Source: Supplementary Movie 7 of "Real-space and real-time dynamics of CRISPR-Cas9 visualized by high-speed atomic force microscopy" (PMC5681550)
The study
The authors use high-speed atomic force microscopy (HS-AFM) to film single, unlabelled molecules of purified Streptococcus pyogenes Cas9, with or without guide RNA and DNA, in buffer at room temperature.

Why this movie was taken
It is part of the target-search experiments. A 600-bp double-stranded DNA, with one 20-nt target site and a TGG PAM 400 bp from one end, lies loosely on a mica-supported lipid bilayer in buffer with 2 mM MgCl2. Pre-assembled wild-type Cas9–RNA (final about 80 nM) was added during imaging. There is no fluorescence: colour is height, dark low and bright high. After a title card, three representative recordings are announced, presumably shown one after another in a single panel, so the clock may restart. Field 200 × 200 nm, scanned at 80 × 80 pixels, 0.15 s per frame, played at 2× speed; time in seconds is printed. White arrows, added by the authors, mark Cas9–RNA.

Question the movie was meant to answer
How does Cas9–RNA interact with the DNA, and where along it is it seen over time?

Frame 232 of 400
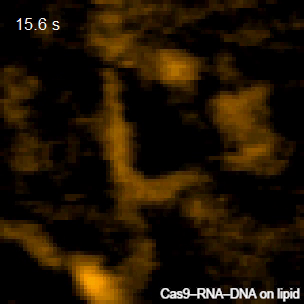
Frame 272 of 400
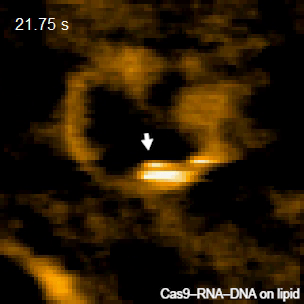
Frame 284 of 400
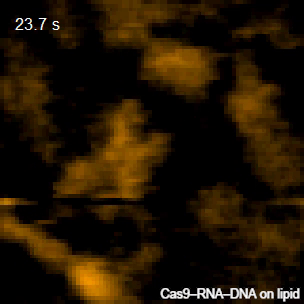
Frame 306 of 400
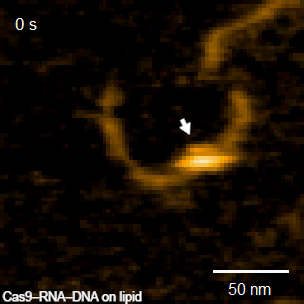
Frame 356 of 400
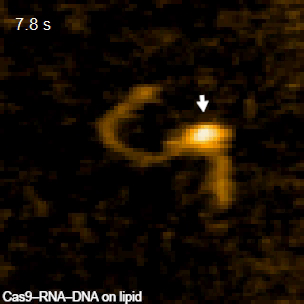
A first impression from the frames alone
The patch turns from compact to strand-like after the DNA parts, a possible cut fragment left behind. Seen: before the parting (frames 229-274) the patch is a compact body roughly 40-55 nm across with the limb running into it. Afterwards (frames 284, 286, 297) the same place carries an elongated, strand-like body roughly 80 nm long that was not obvious earlier. Known: a cut at the target would give pieces of about 70 and 135 nm. Inference: the short product, or the end of a second DNA, may have stayed on the patch. The notes leaned toward one uncut molecule because the moving DNA totals about 180 nm, but folding and overlap make that length uncertain. Alternatives are field drift bringing a neighbouring faint strand into line with the patch, or the patch itself deforming.

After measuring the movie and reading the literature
Surface patch lengthens as Cas9-bound DNA pulls away
In one recording, when a DNA molecule carrying Cas9 pulled off a blurry surface patch, the patch changed within about 0.3 s from a compact to an elongated body; a weaker tail was already there before Cas9 settled, and whether the longer tail is a cut piece of DNA cannot be told from this movie.

In the second recording a DNA limb runs into a blurred patch on the bilayer. Cas9 binds the limb from about frame 251, and near frame 277 the DNA pulls off. The first reader saw the patch become strand-like and suggested a cut fragment. This is one event in one recording, and the controls that would settle it (dCas9 on lipid, an end-labelled short arm) are not in the paper.

What is seen. The field jumps by about 25 nm at frame 272 and 37 nm at 284, and display brightness rises in 272-283; neither explains the change. After registration the patch goes from about 65 x 47 nm to about 80 x 33-42 nm. The outer-tail signal is 11 in frame 277, when the DNA is clear of the patch, and 34-67 in 20 of 20 later frames.

It is partly old. Averages of 132-151, before Cas9 settles, show a fainter curved tail on the same side, and patch signal shows no net gain. Against this, the outer tail was near background before, so that part is largely new. Movie 8 has similar blurred elongated patches before its first arrow I saw.

Was the DNA cut? The idea is sound: magnesium is present, the short product would be 68 nm, and on AP-mica Cas9 mostly keeps the 400-bp side and frees the PAM side within seconds. Tail length and cross-section fit, and the loose object measures 135-138 nm equivalent in two frames. That measure also undercounts the intact limb, so it cannot decide. By eye, some frames show arms on both sides of Cas9, which would mean the short arm left with it. I tested this by counting arms joined to Cas9: two or more in 5, 4 and 0 of 18 frames at three thresholds, against 8, 14 and 11 of 24 in recording 3, where two arms are plain. The detector is insensitive, but the result does not support an intact molecule, and I no longer rest on it.

My reading, inferred, is a separate loose body whose weak tail spread when the DNA left (about 50%). A retained product is about 25%, a second DNA's end about 20%. Cause and mechanism are untested.

The text, Figs 2, 3, 5, 6, Supplementary Fig. 7 and the supplement passages I read do not mention the event. Even the fragment reading would repeat the source paper's own product release (PMC5681550) on another surface, so interest is low.

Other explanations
1) Cut, with the PAM-side 200-bp product (about 68 nm) left on the patch: about 25%.
FOR: tail 75-80 nm long, roughly one limb in cross-section; in 264-276 Cas9 lies about 60 nm from the visible limb end (by eye). Parting comes about 4 s after Cas9 settles (frame 251), inside the paper's 0.4-29.2 s low-height dwell; on AP-mica Cas9 mostly keeps the 400-bp side and frees the PAM side, with a suspected tip effect. Loose object 135 nm equivalent in 284, with no bright Cas9 in view, and 138 in 288, near the 136 nm of 400 bp. In frame 283 Cas9 lies near the lower end of the strand. Most post-parting frames give a single arm.
AGAINST: weak earlier tail; no patch gain (weak); arms either side of Cas9 in some frames by eye. Frame 284 has disturbed scan lines and the same measure on the intact limb gave 103-138 nm within its window, so it cannot separate 135 from 204 nm.

2) A second DNA's end on the patch, freed to lie straight: about 20%. FOR: cross-section near duplex; other strands in the field. AGAINST: body 33-42 nm wide, never resolved as a line.

3) Drift or display alone: under 5%. AGAINST: survives registration and gain correction, and the second field jump.

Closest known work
NEAREST, opened: PMC5681550 (the source). On AP-mica Cas9 releases mainly the PAM-side product and stays on the non-PAM side (n = 181). Same enzyme, DNA and expected fragment; differs in surface, and there the free end is seen. Left as new: only a single patch-shape change on a lipid bilayer, of untested cause.
PMC4605321 (opened, passages): dry AFM; about 5% of substrates cleaved and separated. Same question, static images.
PMC9463129 (opened, abstract and introduction passages): products stay on Cas9 until heated or denatured; bulk assay.
PMC11237066 (opened, passages): Cas9 bridges broken ends, stable for hours in vitro; no patch or AFM comparison in the passages read.
Search abstracts only, not opened: PMC10643121, PMC12217974 (Cas9 dissociation after cutting), PMC10217107 (DNA segments diffusing on charged bilayers, simulated).

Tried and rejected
Drift or display as the whole cause: rejected. Two arms on Cas9 as proof of an uncut DNA: withdrawn after the count gave 5, 4, 0 of 18 frames against 8, 14, 11 of 24 in the control. The Cas9 positions after parting were set by eye and 284, 285 and 289 left out. Skeleton length of loose DNA: 275-422 nm over the whole crop, dominated by spurs and neighbouring patches. Volume length of loose DNA: 113-254 nm, Cas9 included in most frames; intact limb 103-138 nm in its window; too loose. Recording 3 volume calibration: limb cross-section differs about threefold, so not used. Literature searches: checks.

